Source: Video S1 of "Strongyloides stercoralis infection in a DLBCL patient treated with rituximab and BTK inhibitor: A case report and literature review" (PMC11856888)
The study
The authors report a 74-year-old man with diffuse large B-cell lymphoma involving the oropharynx and central nervous system, treated with rituximab, the BTK inhibitor orelabrutinib and lenalidomide. After the ninth treatment cycle he was admitted with recurrent diarrhoea; before that he had itching and raised eosinophils that responded poorly to anti-allergic treatment. They looked for the cause.

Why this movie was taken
It records the microscope examination of his stool. It is a single colour light-microscopy view; the bright circle is the microscope field and the dark and blue-green area is outside it. No stain, fluorescent marker or genetic label is mentioned. The paper's related still image was taken on an Olympus CX22LED at ×100; the paper does not say whether the movie used the same settings. There is no scale bar or clock, and frame interval and real duration are not stated.

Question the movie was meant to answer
What is present in the stool sample, and does anything in it move or change shape over time?

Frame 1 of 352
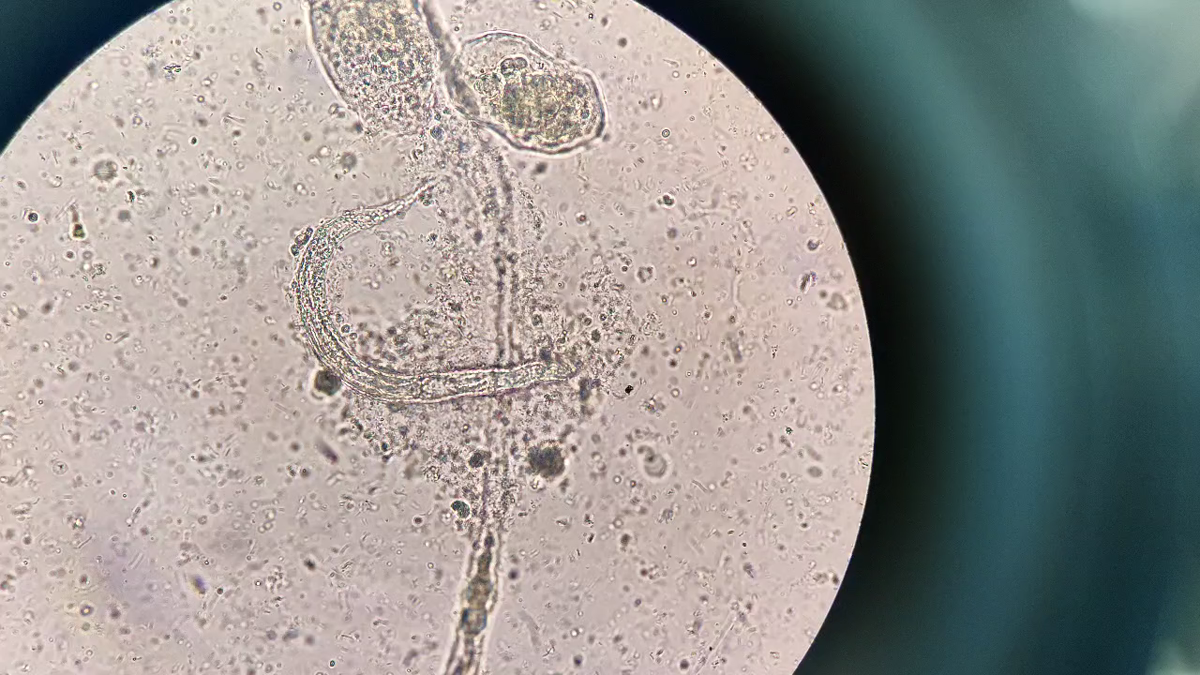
The sample is a mixed community from the gut: undigested food, abundant bacteria-sized particles and, among them, what looks like a nematode larva. This slender body lies bent into a C, tapering to a fine point at one end and blunter at the other, with a smooth outer boundary. Its blunt end holds a paler stretch, roughly the first quarter to third of the body, followed by a granular, darker-edged core. That fits a short oesophagus leading into a gut with storage granules, and makes the blunt end probably the head. Two walled, granule-filled sacs and the long strand crossing the larva are probably plant residue, whose walls resist human digestion.

A nematode moves by contracting longitudinal muscles alternately on opposite sides against its pressurised body cavity, so a living larva should bend and straighten while a plant fibre should not. The movie tests that difference. In fresh stool, a larva with itching and eosinophilia suggests Strongyloides stercoralis, whose larvae hatch in the intestinal mucosa and can reinfect the same host, a cycle that weakened immunity can amplify. The short front stretch fits a first-stage larva, whose oesophagus takes about 30% of its length, better than the 42–52% of autoinfective filariform larvae [PMC11784425]. Hookworm larvae, usually seen only in older stool, or a free-living contaminant remain possible, because the mouth cavity and genital primordium cannot be resolved here.

For now the larva's outline looks intact and its body is strongly curved, but one frame cannot show whether that bend is active muscle tone or a fixed posture.

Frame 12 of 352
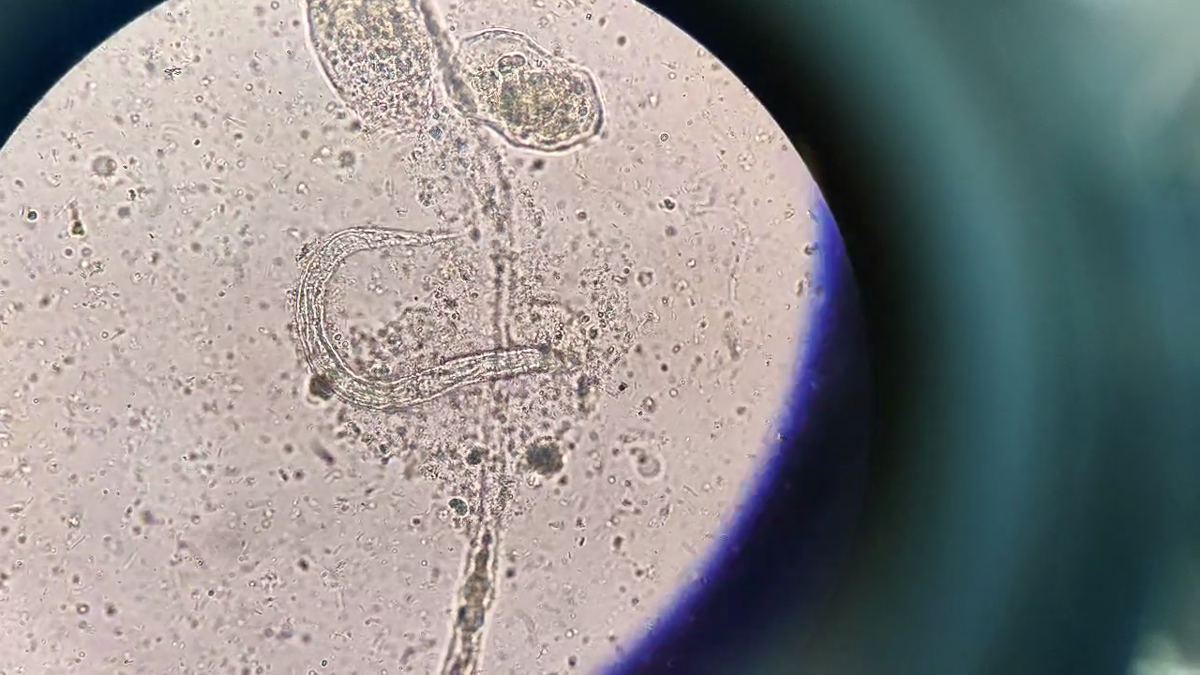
The larva is alive: it actively re-bends its body while everything around it stays still. Its tapered end, probably the tail, swings inward toward the blunt end, losing the outward flick it had near the tip. Most of that swing comes early and then slows. Meanwhile the blunt end lifts slightly, and the bend behind it deepens. The plant-like sacs and the long strand barely move, so drift of the slide or flow of fluid cannot explain a change in the worm's own shape.

Underneath, longitudinal muscle is probably shortening along the inner side of each bend while the opposite side relaxes, with the pressurised body cavity and elastic cuticle acting as the skeleton that turns contraction into bending. The larva changes posture without travelling, perhaps because it gets little grip in watery stool. This answers the earlier doubt about a fixed posture, but motility alone does not separate Strongyloides from hookworm or a free-living nematode.

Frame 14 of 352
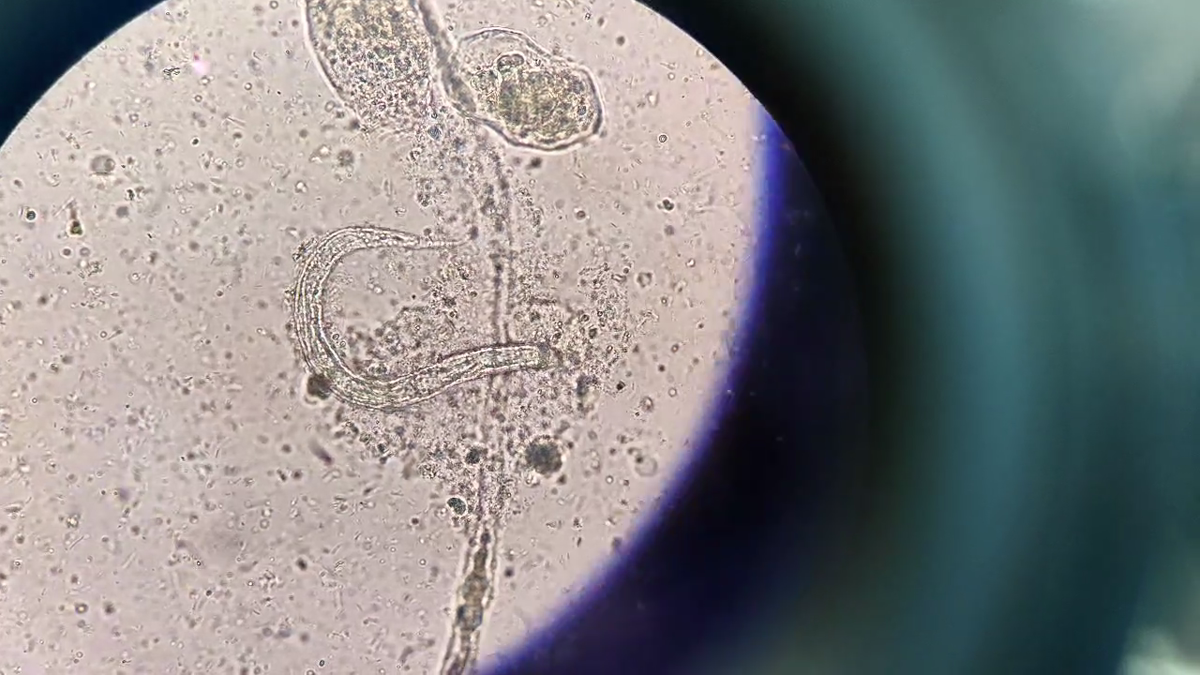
The larva continues the same slow bend, closing its C slightly further. Just before the tip, the tapered end dips a little more toward the inside of the curve, while the blunt end rises by a similarly small amount. The mid-body keeps its place, and the sacs, strand and nearby particles stay almost still, so the two ends are moving relative to the worm's own body. The shrinking bright field comes from the viewing alignment and says nothing about the sample.

Probably the longitudinal muscle on the inner side of the C is still shortening at both ends, while the middle holds its bend. The change is small and there is no reversal of the curve, so this is one continuing posture change rather than a full locomotor wave, in which bends would travel along the body. It adds modest support that the larva is alive, but no new anatomy to identify the species.

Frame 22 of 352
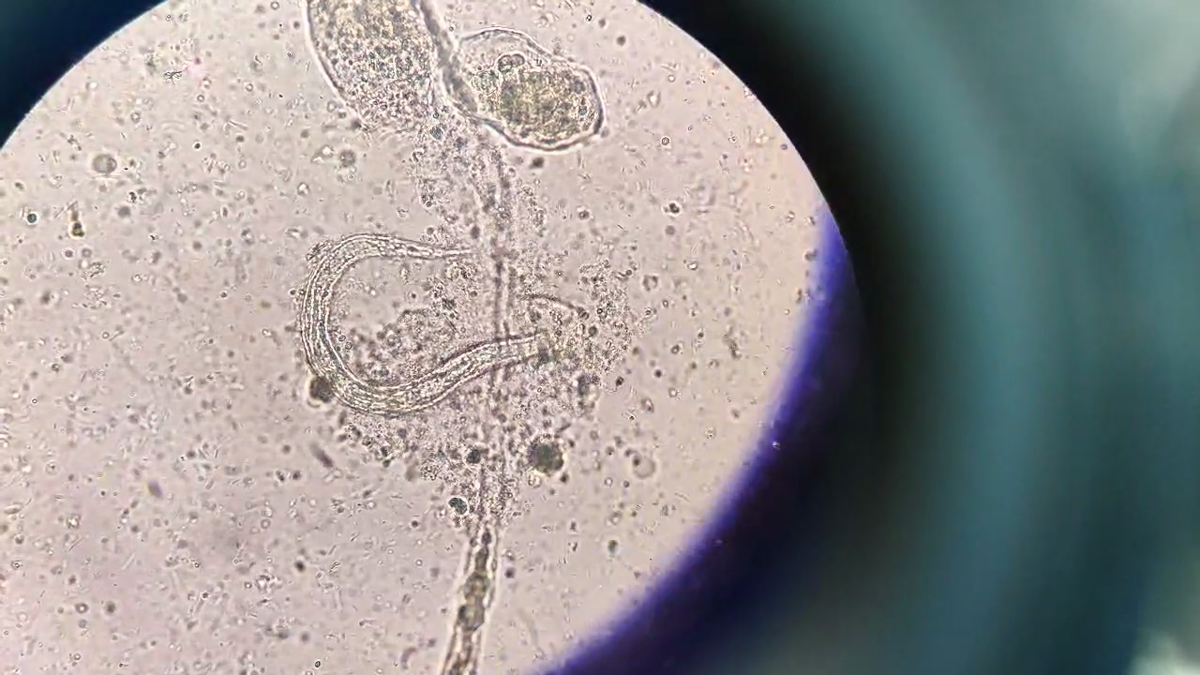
The larva keeps tightening its C, and the middle of its body now joins in. Its blunt end rises and tilts more steeply toward the tail, while the tail and the adjoining arch sink toward it, narrowing the mouth of the C. The outer side of the mid-body, which held its place before, also shifts slightly inward. The two sacs and the strand stay put, so the worm is reshaping itself rather than being carried by fluid.

Probably the longitudinal muscle along the inner side of the curve is still shortening, now over more of the body's length, and the pressurised body cavity turns that shortening into a tighter bend. The closure is gradual, and the curve neither reverses nor visibly sends a bend down the body. The larva therefore still flexes without travelling. Cold, ageing of the sample or drag from the surrounding debris could each slow it, but the movie cannot tell these apart.

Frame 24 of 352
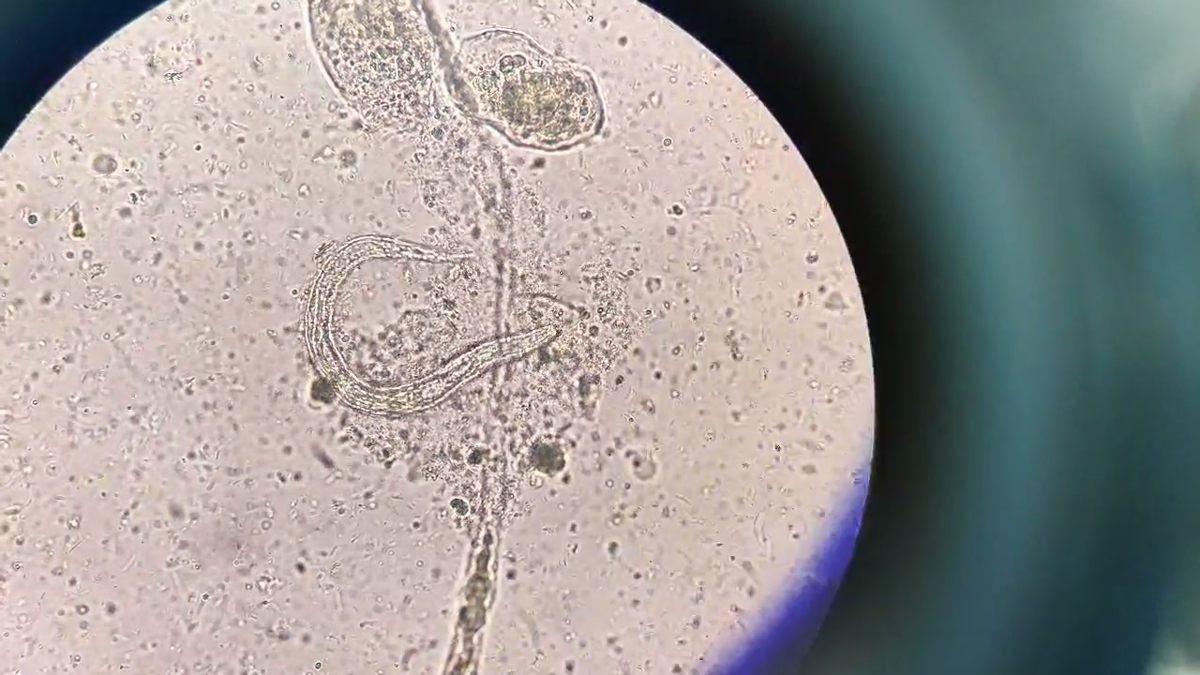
The larva's blunt end, probably the head, swings and reaches outward through the surrounding debris while the rest of the body changes much less. In the earlier view this end levelled off near its tip. Now it rises in a straighter line, and its tip lies farther beyond the long strand. The tail tip and the outer side of the mid-body shift only slightly, in the same general direction, while the sacs and strand hold still, so the larva is moving itself.

Probably the longitudinal muscle on the outer side of the front end is relaxing as its partner on the inner side shortens, which undoes the counter-bend near the tip. The slight shift of the mid-body could mean that the body is beginning to follow the head, but it is too small to count as crawling. The tip's outline is now clearer of debris, yet the mouth cavity still cannot be resolved, so the species stays open.

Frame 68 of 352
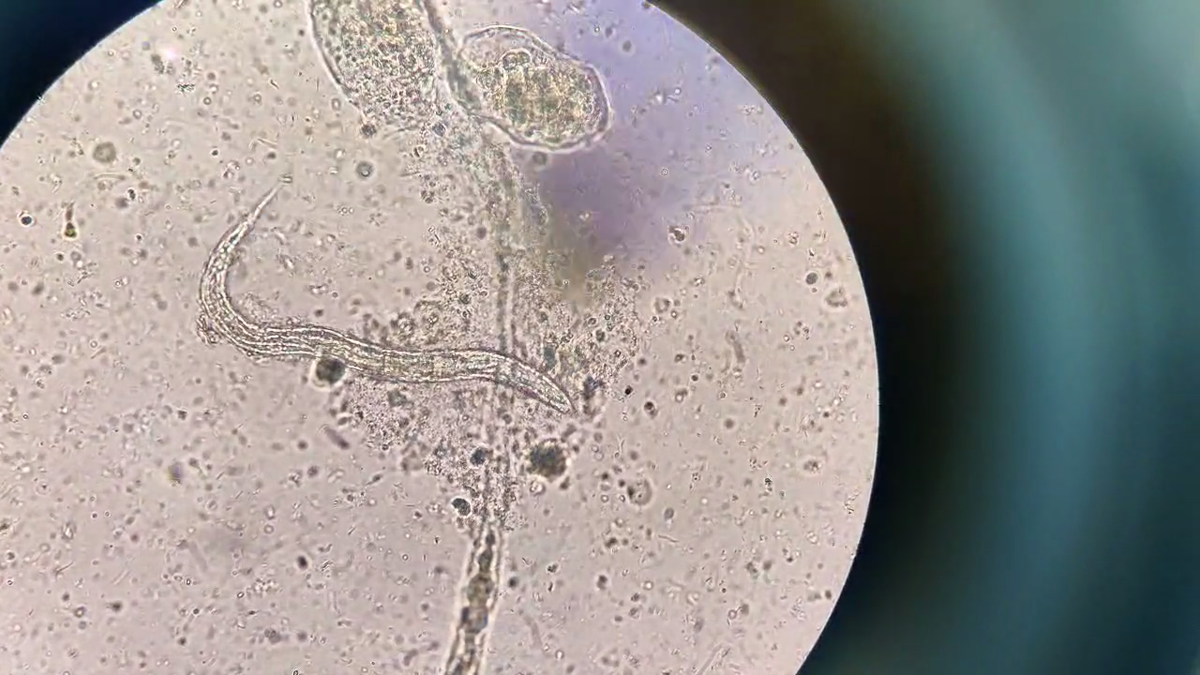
The larva now reverses its bend: the C that had been closing opens, and the front half curves the other way. The blunt end, probably the head, sinks first. The tail then lifts away from the strand and swings outward until it points away from the rest of the body, while the front half flattens and the head dips past level. By the end a shallow S remains, with its sharpest bend confined to the rear part. The sacs, strand and large dark particle hold nearly still, but the smaller dark body touching the larva is carried by most of a body width as the mid-body sweeps past, so the larva pushes or drags loose material.

Probably the longitudinal muscle that had shortened along the inner side of the C is relaxing at the front while the opposite side contracts there. That alternation is how nematodes undulate. A tuft of debris clinging to the cuticle about 70% of the way back marks one point on the body, and the rear bend stays beside it throughout, so the front bend mainly fades rather than visibly passing backward. The head tip gains little ground while the curved rear shifts away from it, so the larva extends more than it advances. This weakens my earlier suggestion that the body was beginning to follow the head.

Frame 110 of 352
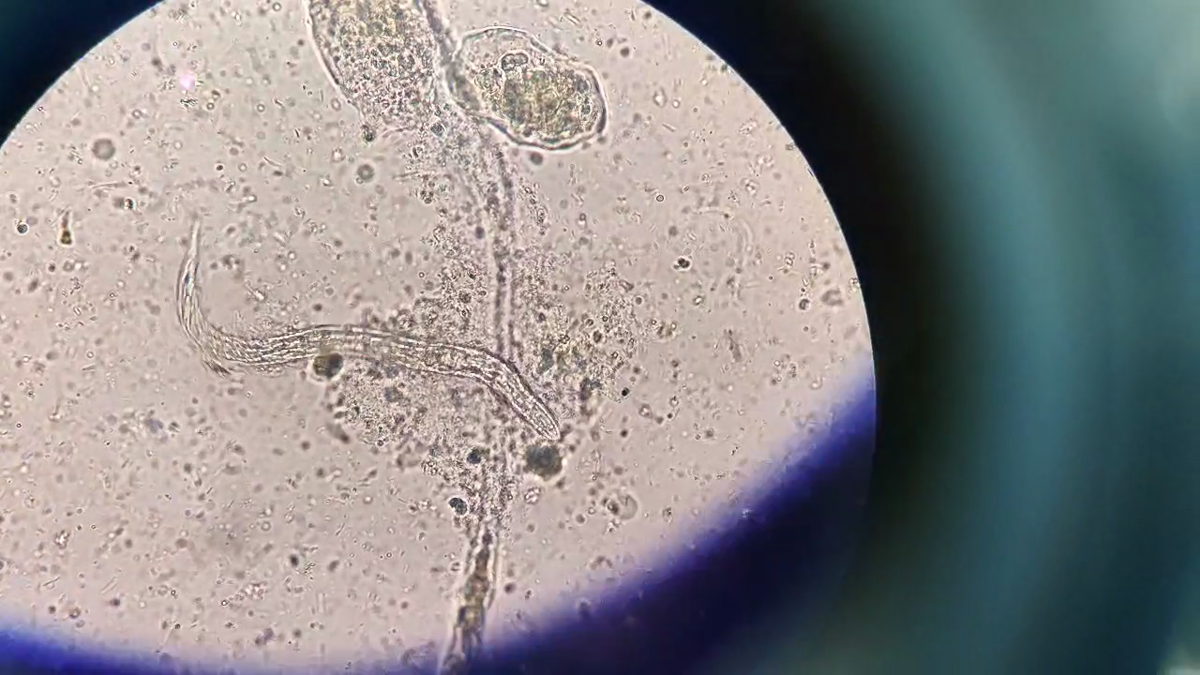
The larva deepens its S-bend in two rounds, with its front and rear curved in opposite directions. The blunt end, probably the head, turns steeply down early and touches the top of the large dark particle while the middle of the body arches behind it. It then draws back and the arch flattens, before the arch rises again and the head settles just short of the particle. The tail stands nearly upright from the rear bend in the first round, eases slightly inward, then shifts outward again. The sacs, strand and large particle stay nearly fixed, so these are the worm's own movements.

Probably longitudinal muscle is contracting on one side at the front and on the opposite side at the rear, the pattern expected of nematode undulation. Head, mid-body and tail all rebound together, and the rear bend persists in much the same part of the body, so these frames, like the last, do not show a bend travelling backward. The head gains little ground, perhaps because the fluid and loose debris offer too little grip. Coordinated muscle control therefore looks intact, but the species remains unresolved.

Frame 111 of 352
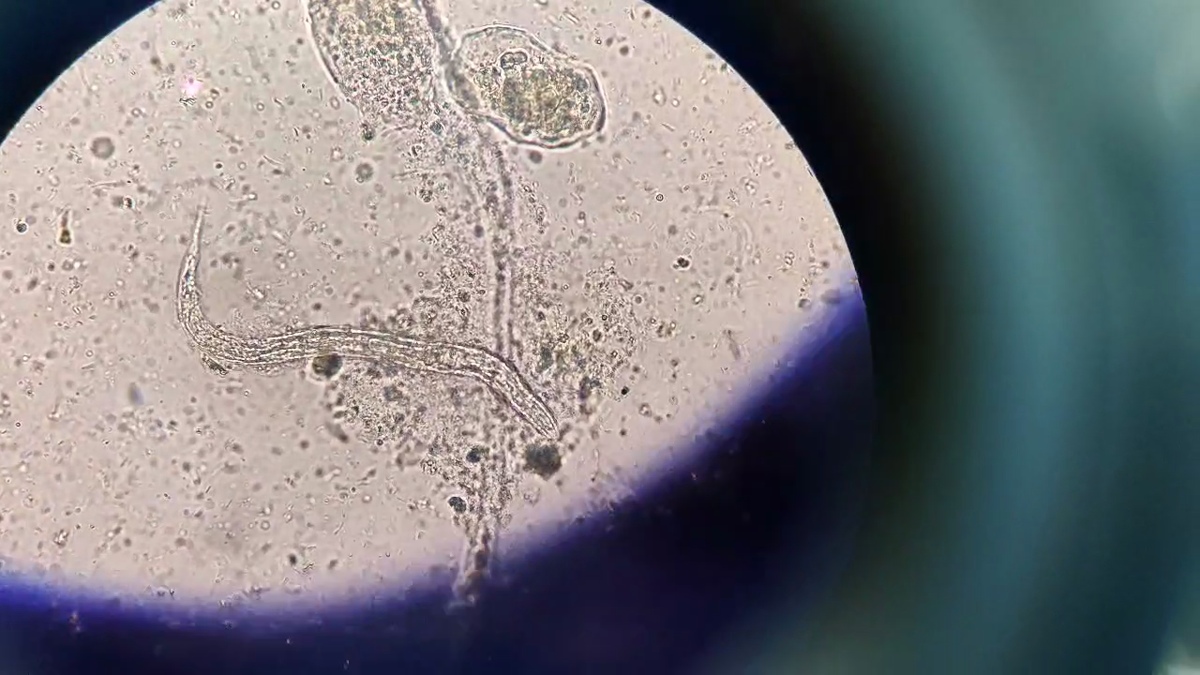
The larva holds its S-shaped posture over this single-frame step, with no new bend and no advance. The probable head still stops just short of the dark particle, the mid-body keeps its arch, and the rear bend stays in the same part of the worm. The fine tail tip looks marginally different, but the change is too small to count as a movement. The bright area shrinks because the viewing alignment shifted, so the larva and its surroundings are unaffected.

A pause this short says little about the animal's vigour. Probably the longitudinal muscles on opposite sides at the front and rear are keeping their tension against the pressurised body cavity, but slow relaxation would look the same over so brief a step. The step neither supports nor rules out a bend travelling along the body, and it adds no anatomy that would identify the species.

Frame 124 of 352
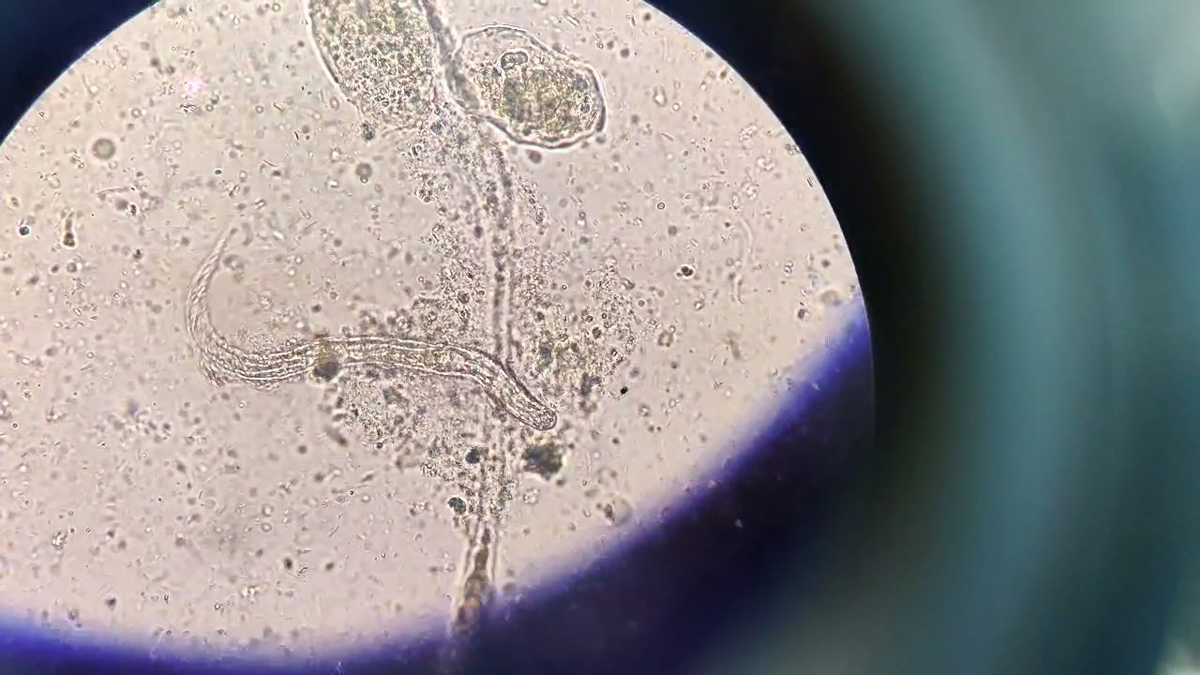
The larva now curls its tail back over its rear bend while its probable head eases away from the dark particle. The tail, nearly straight and upright before, becomes a smooth hook with its tip turned toward the mid-body. At the other end, the head turns less steeply and draws back slightly, opening a gap. Between them, the rear body sinks until it overlaps the small dark body beside it. The sacs and nearby debris hold their places, so the worm is still moving itself.

Probably longitudinal muscle on the inner side of the rear bend is now shortening farther into the tail, spreading the curvature toward the tip. That modestly revives the idea of a wave travelling backward, though tightening of one standing bend remains possible. The tail briefly fades and returns softer, perhaps through refocusing or a change in depth. The head's rounded end is clearer, but its mouth cavity remains unresolved, so the species is still open.

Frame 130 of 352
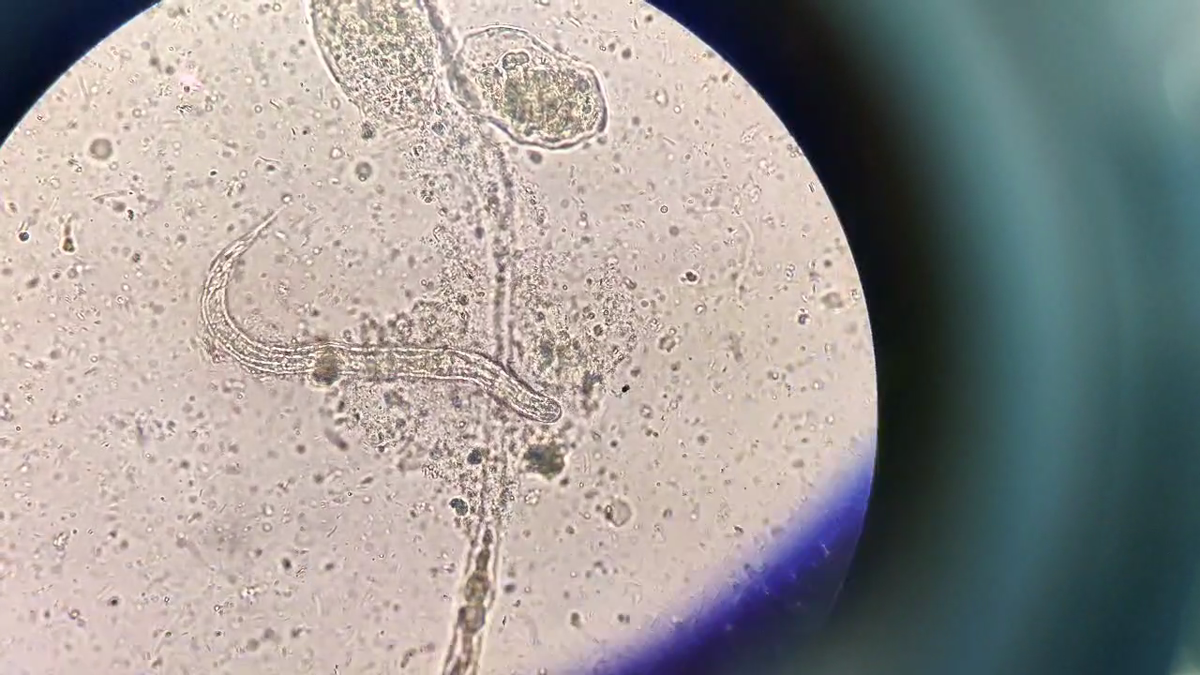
The larva sweeps its tail further inward over its rear bend, while its probable head swings the other way, levelling out and moving off the dark particle. The tail tip moves steadily toward the mid-body as the rear bend rounds from a tight corner into a broader hook. That bend also lifts and shifts slightly toward the head, and the mid-body arch flattens. The sacs and particle hold their places, so the worm is still driving this itself.

Probably the inner-side longitudinal muscle of the hook stays shortened into the tail, while the muscle behind the head eases and its opposite side takes up tension. With the front straightening as curvature spreads rearward, this fits a backward-travelling wave a little better, though a standing bend changing shape remains possible. Head and rear bend both shift slightly forward, but too little to call crawling. The tail now looks sharply pointed, which Strongyloides and hookworm first-stage larvae share, so species remains open.

